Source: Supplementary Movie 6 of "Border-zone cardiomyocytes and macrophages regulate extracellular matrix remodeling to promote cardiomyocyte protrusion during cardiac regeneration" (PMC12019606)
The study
The authors freeze-injure (cryoinjure) the ventricle of adult zebrafish and examine how heart muscle cells (cardiomyocytes) and other cells behave where surviving muscle meets the collagen-containing injured tissue, called the border zone.

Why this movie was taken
It films macrophages at the border zone in a living vibratome slice (100 µm thick) of a ventricle 10 days after cryoinjury, kept in culture; a companion movie films macrophages within the injured area. The fish carry Tg(mpeg1:EGFP), which labels macrophages, and Tg(myl7:lck-mScarlet), which labels cardiomyocyte membranes. Only one colour, cyan, is visible in the frames; it is taken to be the mpeg1:EGFP signal, so cardiomyocytes are not seen. Single panel, confocal, 20x objective, 1.5 µm z-steps, one frame every 15 min. The printed clock runs from 00:00 to 08:00 h (the methods state 6 h for this type of recording). No scale bar; the injury border is not marked.

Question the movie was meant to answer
What shapes do macrophages at the border zone have, and how do they behave over several hours?

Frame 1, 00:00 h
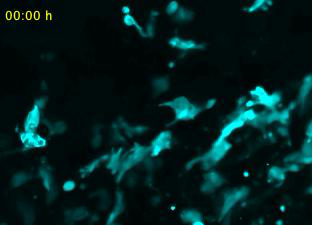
At the border zone, macrophages share the tissue with surviving heart muscle and collagen-containing injured tissue. In zebrafish hearts generally, macrophages clear dead cells after injury, remodel matrix and signal to other cells, while border-zone cardiomyocytes partly dedifferentiate, divide and replace lost muscle. By 10 days, regrowth is normally under way. The slice keeps this local tissue alive but cuts it off from circulation, so the movie tests how macrophages already present behave, not recruitment from blood.

At the start, mpeg1:EGFP reveals a dense, varied population. Many macrophages are stretched out, and in the central and lower tissue several lie end to end along a shared slanting axis, probably following muscle or matrix fibres that are unlabelled here. One central cell spreads into a star with several tapering processes, a shape suited to probing its surroundings; another carries a bulbous body on a thin, bent process. The brightest strand may be one long cell or several in contact. Dark pockets in a bright cell at the tissue's far side could be vacuoles or phagosomes, or gaps between folds. Small, compact round bodies could be rounded macrophages or fragments, including damage from slicing. Shape alone cannot yet tell migrating cells from anchored ones that only move their processes.

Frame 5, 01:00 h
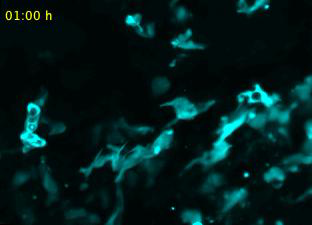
Over this first hour most macrophages hold their positions while remodelling their edges and interiors, which favours anchored surveillance over migration. The star-shaped cell keeps its body in place while one bulb-tipped process becomes a smooth taper. The aligned central cells keep their axis but sprout fine spikes, probably actin-driven protrusions testing nearby matrix or cells. The cell with the bent process loses its bulbous head by 00:30 and rebuilds it by 01:00. Its elongated neighbour extends a thin process to a small body below it at 00:15 and 00:45, so that body is probably the process tip, and pushes out a side lobe on its other edge by 01:00.

The bright cell at the tissue's far side now holds several sharply rimmed round compartments, clear from 00:30, making vacuoles or phagosomes likelier than folds. Below the brightest strand, another cell rounds up and carries a ringed compartment by 00:45. A similar cavity in the branched cell above the strand appears by 00:15 and is distinct from 00:45. These spaces exclude EGFP; they may hold engulfed debris or fluid, or reflect culture stress, as no cargo is labelled.

Two compact round bodies disappear, one by 00:30 and one by 00:45, probably drifting or moving out of focus.

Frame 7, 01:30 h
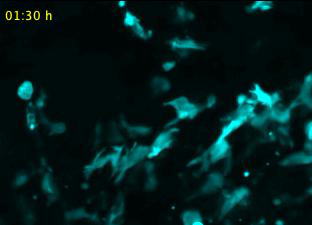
The far-side vacuolated macrophage changes fastest, showing that anchored surveillance does not describe every cell here. At 01:15 its lower part is still pushing out lobes around its compartments; by 01:30 that part is gone, leaving a smooth round body just above and a dim remnant that still holds ringed compartments. The cell may have let go and rounded up, shedding its vacuolated part, or be dying under its load or culture stress. It may also have been two cells all along, one of which left the focal plane.

The round cell with a ringed compartment below the brightest strand vanishes between 01:00 and 01:15 while its neighbours stay. Both vacuolated cells thus lose their place within half an hour, perhaps by detaching, crawling or leaving focus.

The cavity in the branched cell breaks into smaller pockets by 01:15, and by 01:30 it is only a partly open gap between the spiky cell's processes and a compact body. That favours a space framed by processes over a sealed vacuole.

Elsewhere protrusions are reversible: the star-shaped cell regrows its bulb-tipped process around a fixed body, and the upper cell withdraws its side lobe, so that lobe was probing rather than migration. The aligned cells keep their axis, still spiking.

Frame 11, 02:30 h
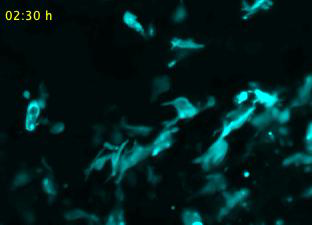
The far-side vacuolated macrophage refills instead of breaking down, which weakens my earlier idea of shedding or death. Its dim remnant regains a crisp ringed compartment by 01:45, then brightens and thickens around it while the round body above shrinks to a small spot by 02:30. Cytoplasm may be flowing back through a thin link, or two cells may be moving through focus.

The brightest strand now looks like several macrophages in contact. By 02:00 its upper end has separated from the spiky cell and a compact body, and thin processes join those two around a small dark gap by 02:15. At its lower end, branches loop around a space at 01:45, merge into a broad sheet by 02:15, then fray into fingers, probably as actin is reorganised.

The star-shaped cell repeats its bulb-to-taper-to-bulb cycle around a fixed body. The upper elongated cell extends a process to the small body below, then largely withdraws it, so that body may be its process tip. Local probing still dominates over migration.

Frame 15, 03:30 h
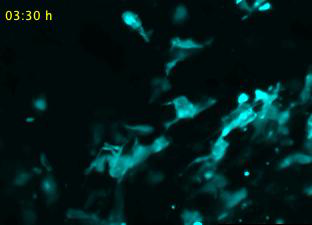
The far-side vacuolated macrophage has largely left its site, the clearest candidate so far for relocation. By 02:45 a branched, partly hollow extension has replaced the small spot above it; by 03:00 the two are continuous through a thin neck and the body has narrowed, supporting a link between the two parts. By 03:15 both are gone, as is the dim oval body beside them, leaving only a small fragment. A thin process still ran from the oval body toward the macrophage at 02:45, so the two were probably attached or parts of one cell. A dim round body that has lain against the macrophage since the start stays unchanged, and nearby cells persist, so the field did not shift. The macrophage may have crawled away or detached as a unit, though a local move in depth cannot be excluded.

The central aligned macrophages trade separate curved spikes for a broader lobe while keeping their fine upper processes, probably by spreading lamellae; an open notch remains between their lobes. Conversely, the brightest strand's lower sheet condenses into a compact body with a slender process. The compact cell near its top loops at 02:45, then rounds into a smooth sphere, loosening contact with its neighbour. The star-shaped cell's bulb tapers again around a fixed body.

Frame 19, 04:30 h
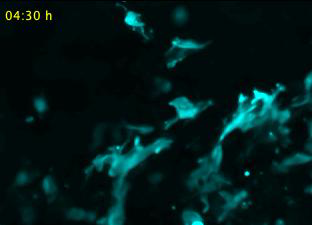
Macrophages in the brightest strand now rebuild contacts they had loosened, cycling between compact and spread states without leaving their sites. The upper end of the strand rejoins the spiky cell by 04:00 around a dark gap. That gap has stayed at the same place between them since 00:00, so it is more likely a tissue space or fixed unlabelled structure that both cells border than a new engulfment. The neighbouring sphere stays round until 04:15, then becomes a small spiky body linked to the strand by a faint veil by 04:30, so its rounding was reversible. Rounding can precede division, but no pair of daughters is resolved. The compact lower body stretches from 04:00 and joins a thin, perforated sheet, probably by spreading actin-rich lamellae over nearby matrix or cells.

The central aligned macrophages lose most of their fine upper processes. A faint column below them, connected at 03:45 and interrupted at 04:00, rejoins and thickens by 04:30, either a growing process or a deeper cell rising into focus. The upper rounded cell extends a second process opposite its tail, while the star-shaped cell keeps its body fixed. At the far side, the vacuolated macrophage does not return, which favours departure over a brief focus shift.

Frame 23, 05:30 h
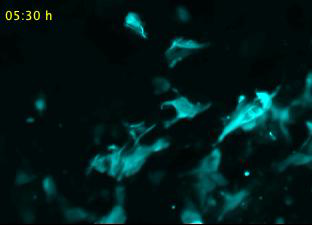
Macrophages in the brightest strand tighten one contact while loosening another, still without leaving their sites. The strand and the spiky cell frame their long-standing dark gap until 05:00; by 05:15 only a thin rim bridges its lower side, and by 05:30 the two bodies press together so that the gap is narrower and dimly filled but still there. Streaks and smaller dark spaces in the strand may be folded, overlapping membranes or new vacuoles. At its lower end, the neck thins and by 05:30 is at most a faint thread, while the perforated sheet below fills into a smoother body, which supports separate cells in contact.

The central aligned macrophages extend long, thin processes toward the star-shaped cell from 05:00, and the slender cell above them branches, probably through actin-driven probing. At their opposite end, the open notch between two lobes is nearly closed off by 05:30, as if the lobes were folding around something unlabelled or simply meeting. Their column below narrows and nearly disconnects, so that link is intermittent. The upper elongated cell's small companion rounds at 05:00, hangs by a thread at 05:15, then rejoins through a thin veil, strengthening the process-tip idea.

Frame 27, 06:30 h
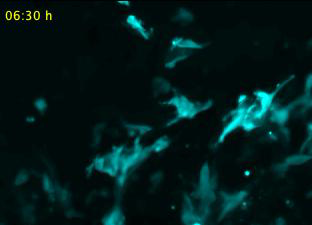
Macrophages in the brightest strand turn from tightening their contact to opening it up, while their bodies stay put. A small dark pocket appears in the strand by 05:45. The spiky cell then sends a curved arm down beside it, and by 06:15 a thin rim encloses the dark gap that had lain between the two cells; it looks irregular and partly open by 06:30. A cup-like protrusion closing and reopening around a fixed space would fit; no cargo is labelled. The spiky cell's outer process lengthens steadily, away from the strand. The small neighbouring body swells into a bright sphere by 06:00 and shrinks again by 06:30, a second reversible rounding with no daughters resolved.

The central aligned macrophages close the former notch between their lobes into a distinct ring by 06:15, which turns angular and faint by 06:30. Its fixed place suggests lobes folding around a space rather than a vacuole born inside one cell.

Below the strand, the former sheet pulls away and reshapes into a tapered spike, strengthening the case for separate cells. A thin process bridges the slender and star-shaped cells from 05:45 to 06:15, then breaks by 06:30, so this apparent contact was brief, though overlap in depth could mimic it.

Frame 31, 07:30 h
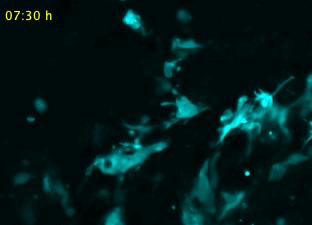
The central aligned macrophages now hold a rounded compartment for about 45 min, the clearest engulfment-like event since the far-side cell left. The ring that had weakened at 06:30 closes again by 06:45 at the site of the former notch, is crisp through 07:15, and at 07:30 is about a third smaller in area, while the surrounding body smooths and loses most of its coarse spikes. A cup sealing into a shrinking phagosome or macropinosome would fit, but so would lobes wrapped around a tissue space, or a stress vacuole, since no cargo is labelled. Along the upper edge, thin processes arch over a second gap from 07:15, probably membrane ruffles folding back.

In the brightest strand, the rimmed space has opened by 06:45 and narrows as a thick band joins the strand to the spiky cell at 07:00; the band then breaks up by 07:30 and a dark gap still separates the two cells. A thin loop on the strand's flank at 07:15 gives way to a solid lobe. Below, the tapered macrophage extends back toward the strand, nearly renewing contact.

The upper elongated cell raises a two-pronged cup at 07:00 and withdraws it by 07:30, while the star-shaped cell shortens its tapering process. Probing remains reversible, with bodies fixed.

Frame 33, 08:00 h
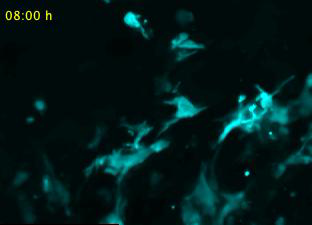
The upper elongated macrophage pulls in its small companion, repeating the extension and withdrawal it has made through the movie, now more completely. The companion leaves its site by 07:45 as a thin, rounded sheet spreads beneath the larger cell, then narrows to a folded wedge by 08:00. The recurrent links between them make process retraction likelier than a separate cell crawling up. On its opposite edge the same macrophage raises a round-tipped protrusion at 07:45, which sinks to a low lobe by 08:00. The upper rounded cell likewise carries a bright bud at 07:45, reduced to a small spot by 08:00.

The central aligned macrophages lose their ringed compartment by 07:45; it may have opened, shrunk, fused with the surface or left focus. Their smooth body turns ragged, the column below reconnects through a thin process, and the slender cell above joins them by a thicker stalk. The brightest strand withdraws its side lobes, then again encloses dark gaps beside the spiky cell by 08:00. The star-shaped cell lengthens its lower process around a fixed body.

Over eight hours, most macrophages here stay put while continually remodelling protrusions and contacts; those lost from view were mainly rounded or vacuolated, most of them in the first 90 min. The movie cannot show whether they engulf debris or signal to cardiomyocytes.

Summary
At the border zone of this 10-day injured ventricle, mpeg1:EGFP macrophages behave mainly as site-holding sentinels: most bodies stay put while edges, processes and contacts are rebuilt between 15-min frames, probably by actin remodelling. Whether they are long-term residents or were recruited is not shown. The star-shaped macrophage holds its site from 00:00 to 08:00 while its processes change between bulbs and tapers. The central aligned macrophages keep their slanting axis but exchange spikes (01:30) for broad lobes (by 04:30); a notch between lobes closes into a ring at 06:15 and again from 06:45 to 07:30. The brightest strand resolves into several touching macrophages that repeatedly join, round up and separate around a dark gap that keeps its place for eight hours; its lower part spreads as a perforated sheet at 04:30 and is a detached spike by 06:30.

The exceptions are mostly rounded or vacuolated. Two small round bodies are lost by 00:45, a round vacuolated cell by 01:15, and the far-side vacuolated macrophage splits into a sphere and a dim remnant at 01:30, partly refills by 02:30 and is gone by 03:15. They may have migrated, detached, died or left focus. In zebrafish hearts generally, depleting resident macrophages before injury impairs debris clearance and scar resolution (PMC10411971); neither function is measured here.

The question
The movie answers this partly. It shows the shapes well: elongated and aligned, star-shaped with several processes (00:00), spiky or sheet-like (04:30), compact and rounded (01:30), and vacuolated (00:00, far side). Individual macrophages move between several of these forms, so shape is often a passing state. Behaviour over hours is mostly local probing around fixed bodies, clearest when the star-shaped cell is compared at 00:00, 04:30 and 08:00. Migration and engulfment stay unresolved, because cells can leave focus and no cargo is labelled.

The companion movie of the injured area shows fewer, rounder macrophages with few processes, though one star-shaped cell there also probes in place; two of its large cells vanish by 01:15. That fits a denser, more branched border-zone population, but with one recording of each region and no marked border it is only suggestive. Another companion, with cardiomyocyte membranes labelled, shows macrophages lying on protruding muscle with bodies largely fixed for five hours, so anchored behaviour recurs.

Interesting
First, the central macrophages keep their shared axis for eight hours despite constant edge remodelling, which could mean that muscle or collagen fibres guide them. The alignment is clear, its cause a guess. Imaging collagen and cardiomyocyte membranes together, then digesting collagen, would test it.

Second, macrophages in the strand repeatedly loosen and renew apparent contacts (04:30, 06:30, 08:00) around one fixed EGFP-free gap, perhaps all gripping the same unlabelled cell, vessel or fibre, or simply crowding on one substrate. I am confident that the gap stays, less so of the contacts, since overlap in depth could mimic them. Labelling vessels and cardiomyocytes, with mosaic two-colour macrophage membranes and finer z-steps, would show what lies there.

Third, other EGFP-free compartments appear and vanish within roughly an hour or two, and both of the most vacuolated cells disappear. They could be macropinosomes, phagosomes, spaces wrapped by lobes, or culture stress; slicing and culture raise cell death somewhat (PMC8489017), and most losses come early in both macrophage movies. In the companion with labelled muscle, cardiomyocyte-membrane spots are several times denser over macrophages than just beside them, as engulfment would predict, though signal bleed-through is not excluded. Fluorescent dextran, labelled cardiomyocyte debris, a lysosomal dye and a death marker would distinguish these, with uninjured slices as controls.

